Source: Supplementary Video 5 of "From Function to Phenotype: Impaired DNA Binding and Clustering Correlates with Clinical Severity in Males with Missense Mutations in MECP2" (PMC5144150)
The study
The authors express normal or mutant human MeCP2, a methylated-DNA-binding protein, fused to GFP in mouse C2C12 myoblasts. They examine the protein's distribution, its mobility and chromatin organization, and compare these with patients' clinical severity.

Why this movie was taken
It belongs to a live-cell FRAP series (P152A, P152H, P152R, T158M, R111G, wild type). By its caption and file order this is R111G, a change at a residue in the DNA-binding face; no label in the frames confirms the construct. Single panel, confocal, 512 x 512 pixels; green is MeCP2-GFP. Chromocenters are clusters of heterochromatin. Protocol: 25 pre-bleach frames, a 200 µs bleach of a chromocenter with a 405 nm laser, then at least 200 post-bleach frames at equal intervals, at 37 °C. A figure legend gives 108.784 ms per frame, but no clock is printed and timing for this file is unconfirmed. No scale bar.

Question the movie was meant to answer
Does GFP fluorescence return to the bleached spot, how fast and how completely?

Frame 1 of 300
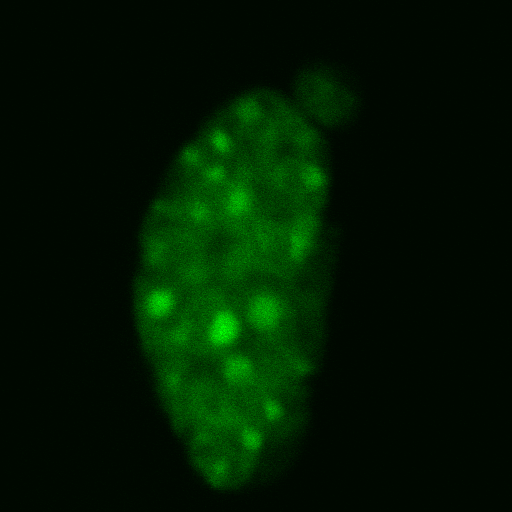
This is the nucleus of a living mouse myoblast, whose MeCP2-GFP is distributed between chromatin-bound and freely diffusing molecules. In mouse cells, chromocenters gather pericentromeric satellite repeats rich in methylated CpG, and MeCP2 concentrates there through its methyl-binding domain, helped by weaker DNA contacts elsewhere in the protein. Bound MeCP2 still exchanges with the nucleoplasmic pool, but normally slowly: in other mouse cells, wild-type foci took about 75 to 105 s to regain half their signal, and about a quarter of the protein did not exchange (PMC11079052). In structural work, arginine 111 contacts the methylated CpG directly, so replacing it with glycine (the presumed construct) should weaken retention.

The nucleus is in its pre-bleach state. The protein is still enriched in more than a dozen rounded chromocenters, the brightest about three times the nucleoplasm. That is unexpected if this is R111G, since a review reports that the substitution abolishes localization to heterochromatin (PMC7226738). Some targeting evidently survives here, perhaps through the weaker contacts, while signal filling the nucleoplasm suggests a substantial loosely bound or free pool, to which expression level could contribute. Darker pockets are probably nucleoli. A faint rounded body beside one nuclear pole may be a micronucleus or bleb.

The planned laser pulse is meant to extinguish GFP in a chromocenter without removing the protein. Any returning signal should then come mainly from unbleached molecules moving in and replacing dark ones; its speed reflects diffusion and unbinding, its extent the exchangeable fraction. This steady image cannot yet show that exchange.

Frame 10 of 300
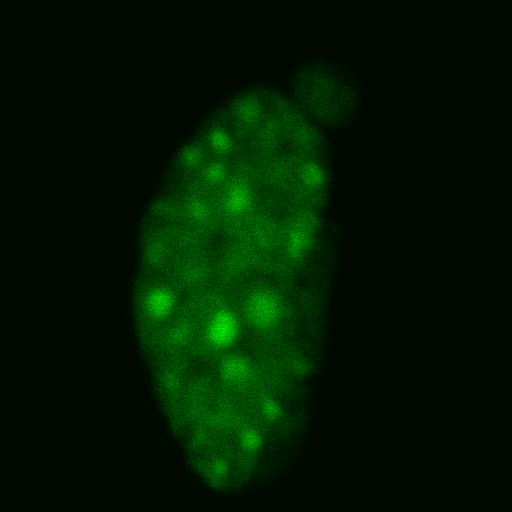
The nucleus stays at its pre-bleach steady state: no chromocenter has darkened, and MeCP2-GFP keeps the same division between heterochromatin and nucleoplasm. The brightest chromocenters remain the brightest, and the diffuse pool between them shows no clear gain or loss, so binding and release are balanced at each site, with no net flow of protein. That balance would look the same whether molecules swap within a fraction of a second or hardly at all, which is why the bleach is needed.

The chromocenters also hold their shapes and their places relative to one another over what would be about one second at the published frame rate. Heterochromatin is therefore nearly stationary on this timescale, as expected for large, compact chromatin clusters. Imaging alone causes no obvious progressive fading here, so this interval gives a usable baseline for judging later loss and return of signal.

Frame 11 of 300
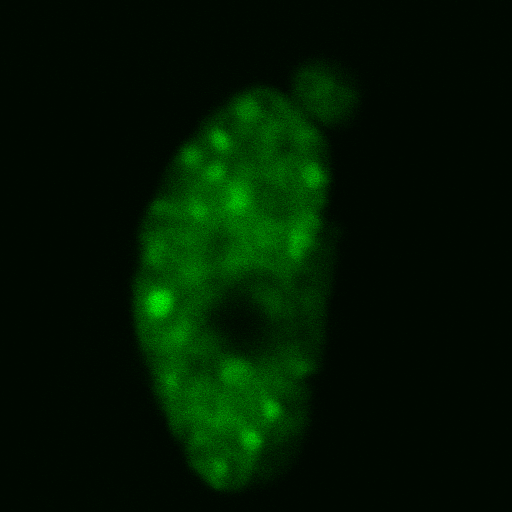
The laser has now destroyed the GFP signal in one patch of the nucleus, abruptly breaking the steady state. The brightest chromocenter has lost over 90% of its signal within a single frame, and its neighbour keeps only a faint remnant on its far side. A third chromocenter, at the rim of the patch toward the lower pole, is dimmed but not erased, so the bleach reached well beyond the single chromocenter the protocol aims for. The MeCP2 there is presumably still bound or diffusing, but invisible. Such sudden loss, confined to one region, fits photobleaching rather than protein leaving the chromatin.

The dark zone also takes in the surrounding nucleoplasm and fades gradually at its edges. A broad laser spot could produce this, as could bleached and unbleached molecules mixing before the image was scanned; one frame cannot separate them. Beyond it the rest of the nucleus, including the faint polar body, brightens by roughly 10 to 15% at the same moment. MeCP2 cannot have redistributed that far and that evenly in one frame. GFP is known to switch reversibly between bright and dark states in such experiments (PMC4169462), so the pulse probably switched some dark GFP back on. The unbleached nucleus remains a fluorescent reservoir for exchange. The bleach follows only ten frames, not the 25 in the published protocol, so the published frame interval may not apply either.

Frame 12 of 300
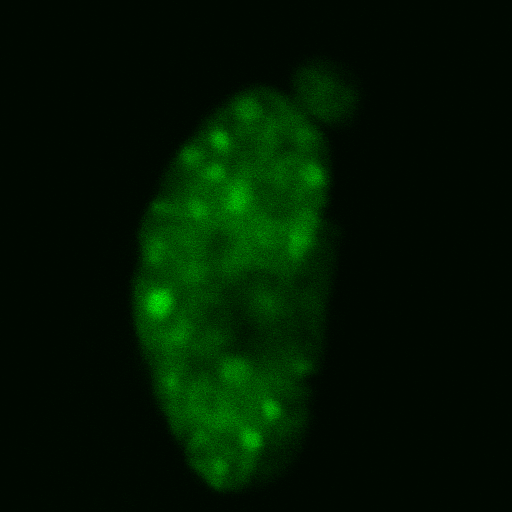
Unbleached MeCP2-GFP is already moving into the bleached zone. Within one frame the sharp, nearly black hole has become a shallower, blurred depression. Its centre gains most, from under a tenth to over a quarter of the pre-bleach signal, while the nucleoplasm just outside its rim loses about a tenth. The rest of the nucleus also dims, by about 5%, probably because GFP brightened by the pulse is switching off again, but the loss beside the bleach is about twice that. The pattern fits a mobile nucleoplasmic pool mixing in both directions, with bright molecules entering and bleached ones leaving. It also makes mixing during the scan a more likely contributor to the soft edges I noted at the bleach.

The partly bleached neighbouring chromocenter now shows as a faint but rounder spot, its signal extending back toward its darkened side. Fluorescent molecules are probably binding sites there as bleached ones let go, although redistribution within the cluster could contribute. The fully bleached chromocenter has not re-emerged as a distinct spot, so the early return looks mainly like diffusion, with rebinding lagging. Unbleached chromocenters stay in place, so the heterochromatin itself is not rearranging.

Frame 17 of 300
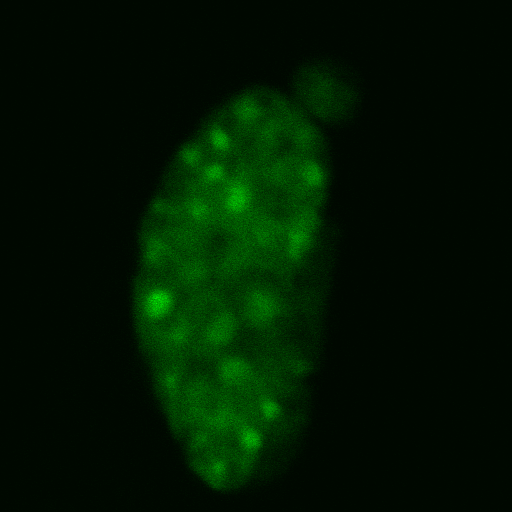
Unbleached MeCP2-GFP is now rebinding the bleached heterochromatin. The chromocenter that had been erased re-emerges where it stood before, first on its side away from the middle of the bleach, and its partly bleached neighbour has become a full, rounded spot. Both now rise above the nucleoplasm around them, which diffusive mixing alone would not explain: arriving molecules are probably being held there, at sites vacated as bleached ones let go. Most of the gain comes in the first three or so frames, then slows, so the lag in rebinding I noted was very brief. If the published frame interval applies, this took about half a second.

Recovery is still partial: the formerly brightest chromocenter is at a little under half its own pre-bleach signal and well below the bright unbleached one at the opposite nuclear edge. The bleached nucleoplasm has filled to roughly two thirds, while the zone around the bleach has dimmed further as bleached molecules spread out. The nearest nuclear margin stays dim, but it was already about half as bright as the rest of the nucleoplasm before the bleach, so a thinner nucleus there may matter more than slow exchange. Such rapid turnover fits weak retention by R111G, but only a wild-type comparison could show that.

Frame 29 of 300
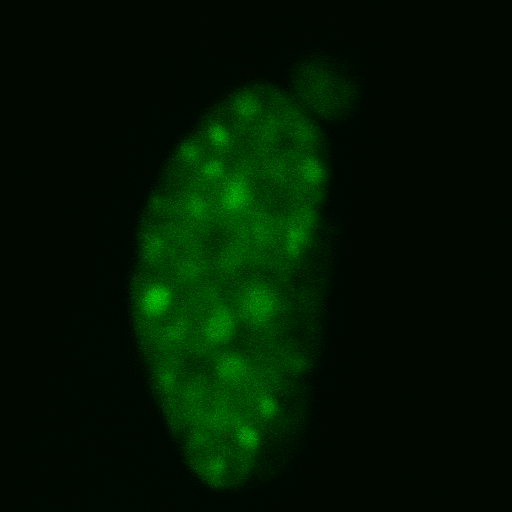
Exchange at the bleached heterochromatin continues, but more slowly than in the first few frames. The erased chromocenter and its neighbour brighten gradually and stand out more clearly from the nucleoplasm, so bleached MeCP2 is still being replaced by fluorescent molecules. With the nucleoplasm around them already largely refilled, this later gain probably depends more on bound molecules letting go, or on repeated rebinding inside dense chromatin, than on simple diffusion. The former brightest chromocenter still falls short of the unbleached one at the opposite nuclear edge. Several unbleached chromocenters look slightly dimmer, which could reflect bleached molecules spreading through the shared pool, imaging loss or a small focus change.

The nucleus drifts slightly as a whole while its chromocenters largely keep their arrangement. The dim nuclear margin barely fills, and it extends well beyond the bleached area, so a thinner or out-of-focus edge now seems likelier than slow exchange.

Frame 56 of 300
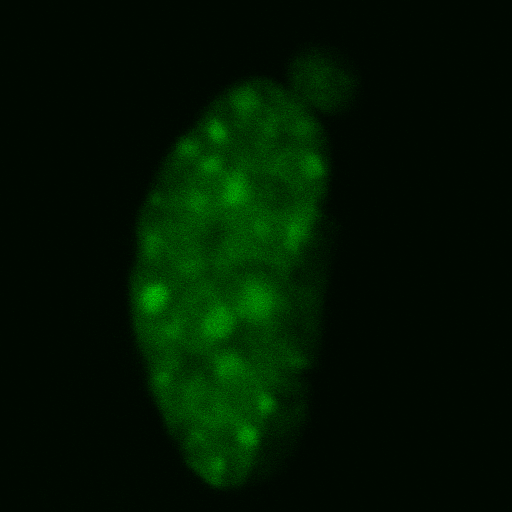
MeCP2-GFP exchange is nearing a new steady state. Over 27 frames, roughly three seconds if the published rate applies, the two bleached chromocenters gain only a little more signal, while the bright unbleached one at the opposite nuclear edge dims slightly. The contrast between bleached and unbleached heterochromatin therefore narrows from both sides, as expected if dark and fluorescent molecules are being shared through the nucleoplasm, although imaging loss or slight defocus could also dim the unbleached site.

The erased chromocenter was the brightest before the bleach, yet it still ranks below that unbleached site. Allowing for the dimming of the whole nucleus, it has regained about two thirds of its original signal, whereas its neighbour has regained over nine tenths. The shortfall may reflect molecules with longer residence or repeated rebinding in dense chromatin, but a truly immobile fraction cannot be inferred while the signal is still creeping upward. Its outline is about as compact as before the bleach, so defocus alone is unlikely to explain its low peak. The nucleus drifts slightly further while its chromocenters keep their arrangement, so protein turns over on a stable heterochromatin scaffold.

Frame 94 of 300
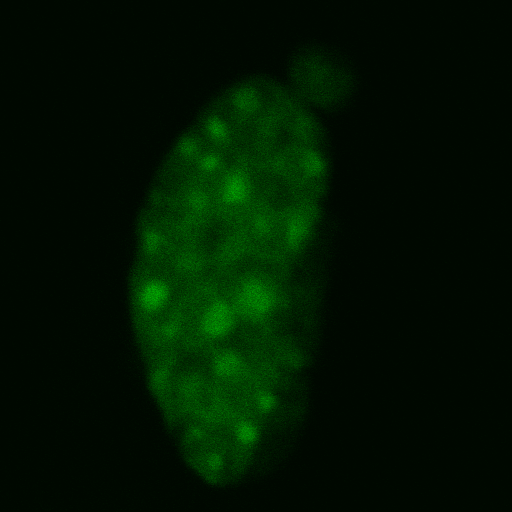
MeCP2-GFP has nearly reached a new steady state: over 38 frames, roughly four seconds if the published rate applies, the two bleached chromocenters show no clear further gain. Most exchangeable molecules have probably now mixed, so binding and release continue without changing the signal, as they did before the bleach.

The erased chromocenter still ranks below the unbleached one at the opposite nuclear edge. The bleach destroyed part of the nucleus's total GFP, but only about a tenth, and imaging has since removed more. After allowing for both, the erased site holds about 70% of its original signal while its neighbour is close to complete, so shared GFP loss does not explain its deficit. A slowly exchanging fraction in that cluster is possible, but one nucleus cannot prove that any MeCP2 is immobile. The nucleoplasm and several unbleached chromocenters also dim slightly. Some small chromocenters at the nuclear margin sharpen while others fade, which suggests a slight focal shift or tilt rather than local binding changes.

The large chromocenters keep their arrangement as the nucleus drifts. The faint body at its pole moves with it, consistent with attachment.

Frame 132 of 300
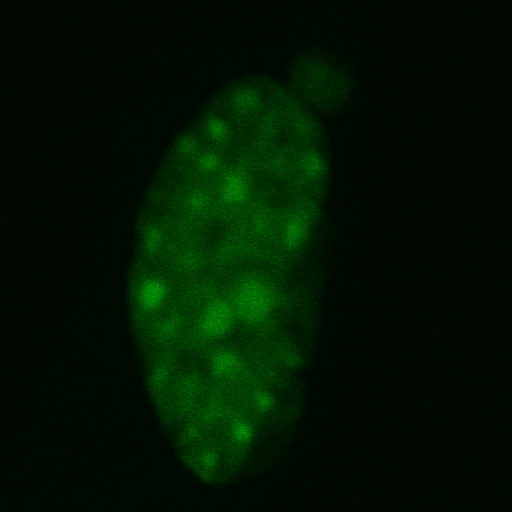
MeCP2-GFP remains at its new steady state: over these 38 frames, about four seconds if the published rate applies, the two bleached chromocenters dim by about 4 to 5%, in step with the nucleus as a whole. A loss this evenly shared points to GFP bleaching by the imaging light more than to continued net exchange at the bleached sites. The unbleached chromocenter at the opposite nuclear edge fades faster, by about 8%, so its lead narrows. Slow mixing could contribute, but the bleached sites gain no share of the nuclear signal and other unbleached chromocenters fade or hold by differing amounts, so a small focus change or tilt is likelier.

The neighbour of the formerly erased chromocenter looks broader and softer, probably because it sits slightly out of focus; the erased one stays compact.

The lower half of the nucleus shifts more than the upper pole, so the nucleus is turning or bending slightly, perhaps under cytoskeletal forces. The chromocenters largely keep their neighbours, and none visibly fuse or disperse.

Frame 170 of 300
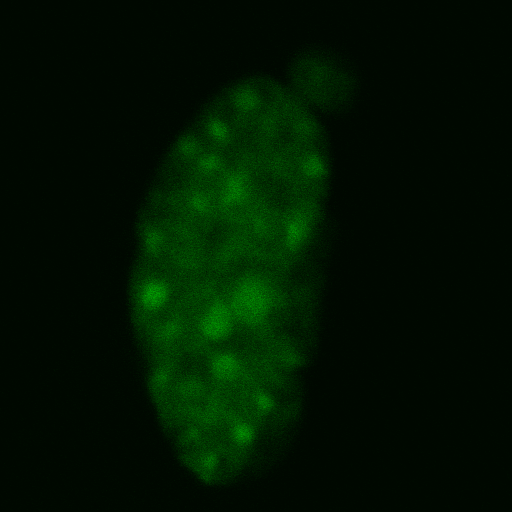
MeCP2-GFP stays at its plateau over another 38 frames, about four seconds if the published rate applies. The two bleached chromocenters still stand clearly above the nucleoplasm and fade by only about 3 to 4%, as the whole nucleus does. Fluorescent and dark molecules are therefore probably replacing each other without net change. The unbleached chromocenter at the opposite nuclear edge again loses slightly more, so the gap closes a little from its side rather than by new recovery. Any remaining slow exchange is too small to see through this dimming, and a small immobile fraction still cannot be told apart from a very slow one.

One unbleached chromocenter in the upper middle of the nucleus softens and fades more than its neighbours. A local loss of binding is possible, but slight movement out of the focal plane is likelier. The nuclear margin beside the bleach remains dim although mixing has long since levelled off, which further favours a thin or out-of-focus edge over slow exchange. The heterochromatin otherwise keeps its arrangement.

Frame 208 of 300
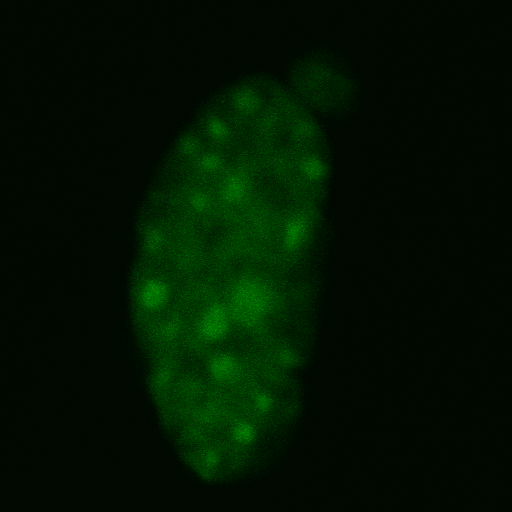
MeCP2-GFP holds its plateau through another 38 frames, about four seconds if the published rate applies. The two bleached chromocenters remain well above the nucleoplasm and keep the same share of the nuclear signal, fading by about 4 to 5% as the nucleus loses about 6%. Loss of GFP to the imaging light probably accounts for most of that decline. The unbleached chromocenter at the opposite nuclear edge fades more, by about 9%, so the formerly erased one now nearly matches it. Because the bleached sites show no matching gain, this probably reflects a focal shift at the unbleached site more than new exchange. Binding and release presumably continue beneath the plateau, but the movie can no longer reveal how fast.

The unbleached chromocenter in the upper middle of the nucleus, which had softened earlier, stays in place and does not disperse, so a focal shift still explains it better than progressive loss of binding. The lower pole draws in very slightly while the upper pole hardly moves, consistent with continued slight turning or bending of the nucleus. Chromocenters keep their neighbours, so this small motion does not reorganize the heterochromatin.

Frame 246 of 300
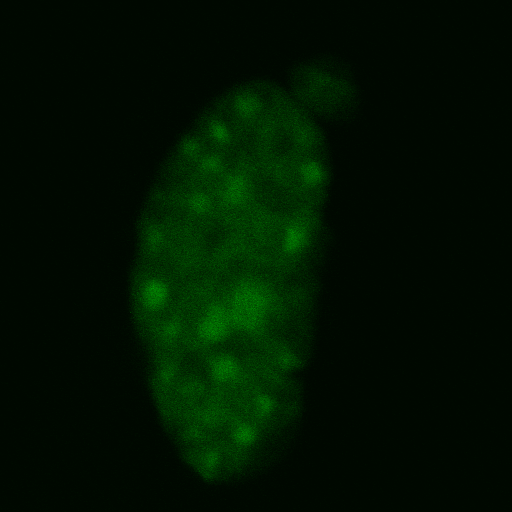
MeCP2-GFP shows no further net exchange over these 38 frames, about four seconds if the published rate applies. The two bleached chromocenters still stand above the nucleoplasm without gaining on the unbleached one at the opposite nuclear edge, so the plateau now rests on a long observation rather than a brief pause. That makes further substantial recovery unlikely on this timescale, but does not by itself show that any MeCP2 is immobile.

The upper pole now draws slightly toward the middle while the lower pole barely moves, and the faint polar body travels with it, again consistent with attachment. The nucleus is probably tilting or shortening slightly under cytoskeletal forces or cell movement. A small chromocenter on the left flank fades, and the boundary between the bleached pair softens. Since their centers stay in place, a focal change is likelier than lost binding or fusion of heterochromatin.

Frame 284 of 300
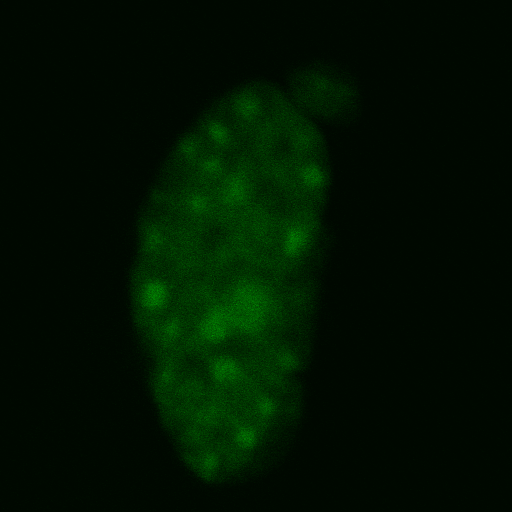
MeCP2-GFP stays at its plateau for another 38 frames, about four seconds if the published rate applies. The two bleached chromocenters remain enriched over the nucleoplasm but gain nothing on the unbleached one at the opposite nuclear edge, and all dim slightly together, as expected from continued loss of GFP to the imaging light.

The movie's answer is therefore a rapid, substantial return followed by a long plateau. Corrected for GFP loss across the whole nucleus, the erased chromocenter holds at about 70% of its original signal and its partly bleached neighbour at about 95%. Most of the exchangeable R111G protein, if that is the construct, probably turned over in the early phase. The remainder at the erased site may exchange very slowly, but a single nucleus that is also tilting cannot show that it is immobile, and attributing the speed to the mutation would require the wild-type recording.

Chromocenters on the right flank and near the lower pole shift very slightly downward while those on the left flank stay nearly fixed, so the nucleus is probably still turning or tilting a little. The small left-flank chromocenter that had faded persists in place, which further favours defocus over lost binding.

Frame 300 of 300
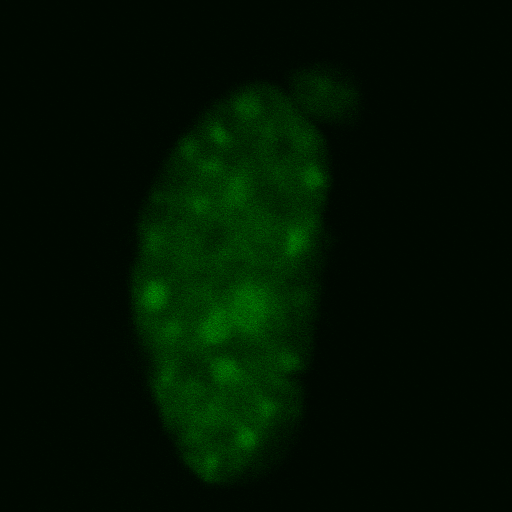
MeCP2-GFP ends the movie at the same plateau: over these last 16 frames, under two seconds if the published rate applies, the two bleached chromocenters neither gain nor lose clearly against the unbleached one at the opposite nuclear edge. Any dimming is slight and shared across the nucleus, so it says nothing new about binding.

The persistence of both spots shows that the recovered protein stays enriched in heterochromatin while, presumably, individual molecules keep binding and leaving. Partial loss of methyl-CpG contact would fit this combination of rapid exchange and surviving enrichment, but normal MeCP2 can also exchange, so the movie alone cannot assign it to R111G.

The chromocenters keep their arrangement, with only a minute shift in the upper nucleus and no fusion or dispersal. The chromatin scaffold has thus outlasted the turnover of much of the MeCP2 bound to it.

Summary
In this mouse myoblast nucleus, MeCP2-GFP is shared between methyl-CpG-rich chromocenters and a substantial nucleoplasmic pool. Until frame 10 the distribution was steady. At frame 11 (about 1.1 s at the published, unconfirmed rate), the laser erased GFP in the brightest chromocenter, most of its neighbour and the nucleoplasm around them, and dimmed a third chromocenter at the rim. The rest of the nucleus brightened briefly by about 10 to 15%, probably GFP switched back on by the pulse. By frame 12, about 0.1 s later, unbleached molecules were blurring the hole while the nucleoplasm just outside it lost signal, which fits rapid diffusion both ways. By frame 17, about 0.65 s after the bleach, both chromocenters rose above the nucleoplasm, so arriving protein was being retained there, presumably as bleached molecules left. Recovery slowed through frames 29 to 56 and levelled off by frame 94, about 9 s after the bleach. Through frame 300, some 31 s after it, the two sites kept a constant share of the signal while the whole nucleus dimmed, probably from imaging loss. The chromocenters largely kept their arrangement, so protein turned over on a stable heterochromatin scaffold.

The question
Fluorescence returns quickly and substantially. Frames 11, 12 and 17 show the loss, the diffusive refilling and the first rebinding; half of the eventual return at the erased chromocenter takes about three frames, roughly 0.3 s at the published rate. Frames 29 and 56 show slower exchange, and frames 94 to 300 a plateau. Corrected for GFP loss across the nucleus, the erased chromocenter levels off at about 70% of its original signal and the partly bleached neighbour at about 95%. The bleach removed only about a tenth of the nuclear GFP, so that loss does not explain the difference. Whether the missing 30% is immobile, very slow or partly lost to focus remains unresolved. In the paper's wild-type movie (Video 6), the bleached chromocenter regains only about 5% by the same frame 17 and no more than half by frame 300, so this protein is retained far less tightly. Other work also finds slow wild-type recovery, 75 to 105 s to half (PMC11079052). This is one nucleus per construct, and absolute times need confirmed timing.

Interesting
First, the brighter of the two bleached chromocenters lost its lead: about one and a half times as bright as its neighbour before the bleach, it is roughly level with it from frame 17 onward. Its more complete bleaching accounts for only part of this. It may hold more slowly exchanging protein, though focus could contribute. Confidence is moderate; equal bleaching of single chromocenters in several cells, corrected for whole-nucleus loss, would test it.

Second, the neighbour looks broader and softer from about frame 132, and clearly by frames 208 and 300, while the erased chromocenter and the unbleached one at the opposite edge stay compact. The 405 nm pulse might have loosened chromatin locally, but tilt or defocus is likelier, since unbleached chromocenters also fade or sharpen unevenly. Confidence is low; z-stacks with a DNA or histone marker, a damage marker and mock-bleached cells would separate these.

Third, the protein is clearly enriched in chromocenters, although a review reports that R111G abolishes localization to heterochromatin (PMC7226738). Overexpression, the remaining DNA contacts or a different construct could explain this. Confidence in the enrichment is high and in its cause low; sequencing the construct and matching expression levels would help.

Fourth, the faint body at the nuclear pole contains MeCP2-GFP without obvious chromocenters and moves with the nucleus. Attachment is fairly likely; whether it is a bleb or a micronucleus is unknown. DNA and lamin staining would identify it, and repeated bleaching of the main nucleus would show whether they share protein.

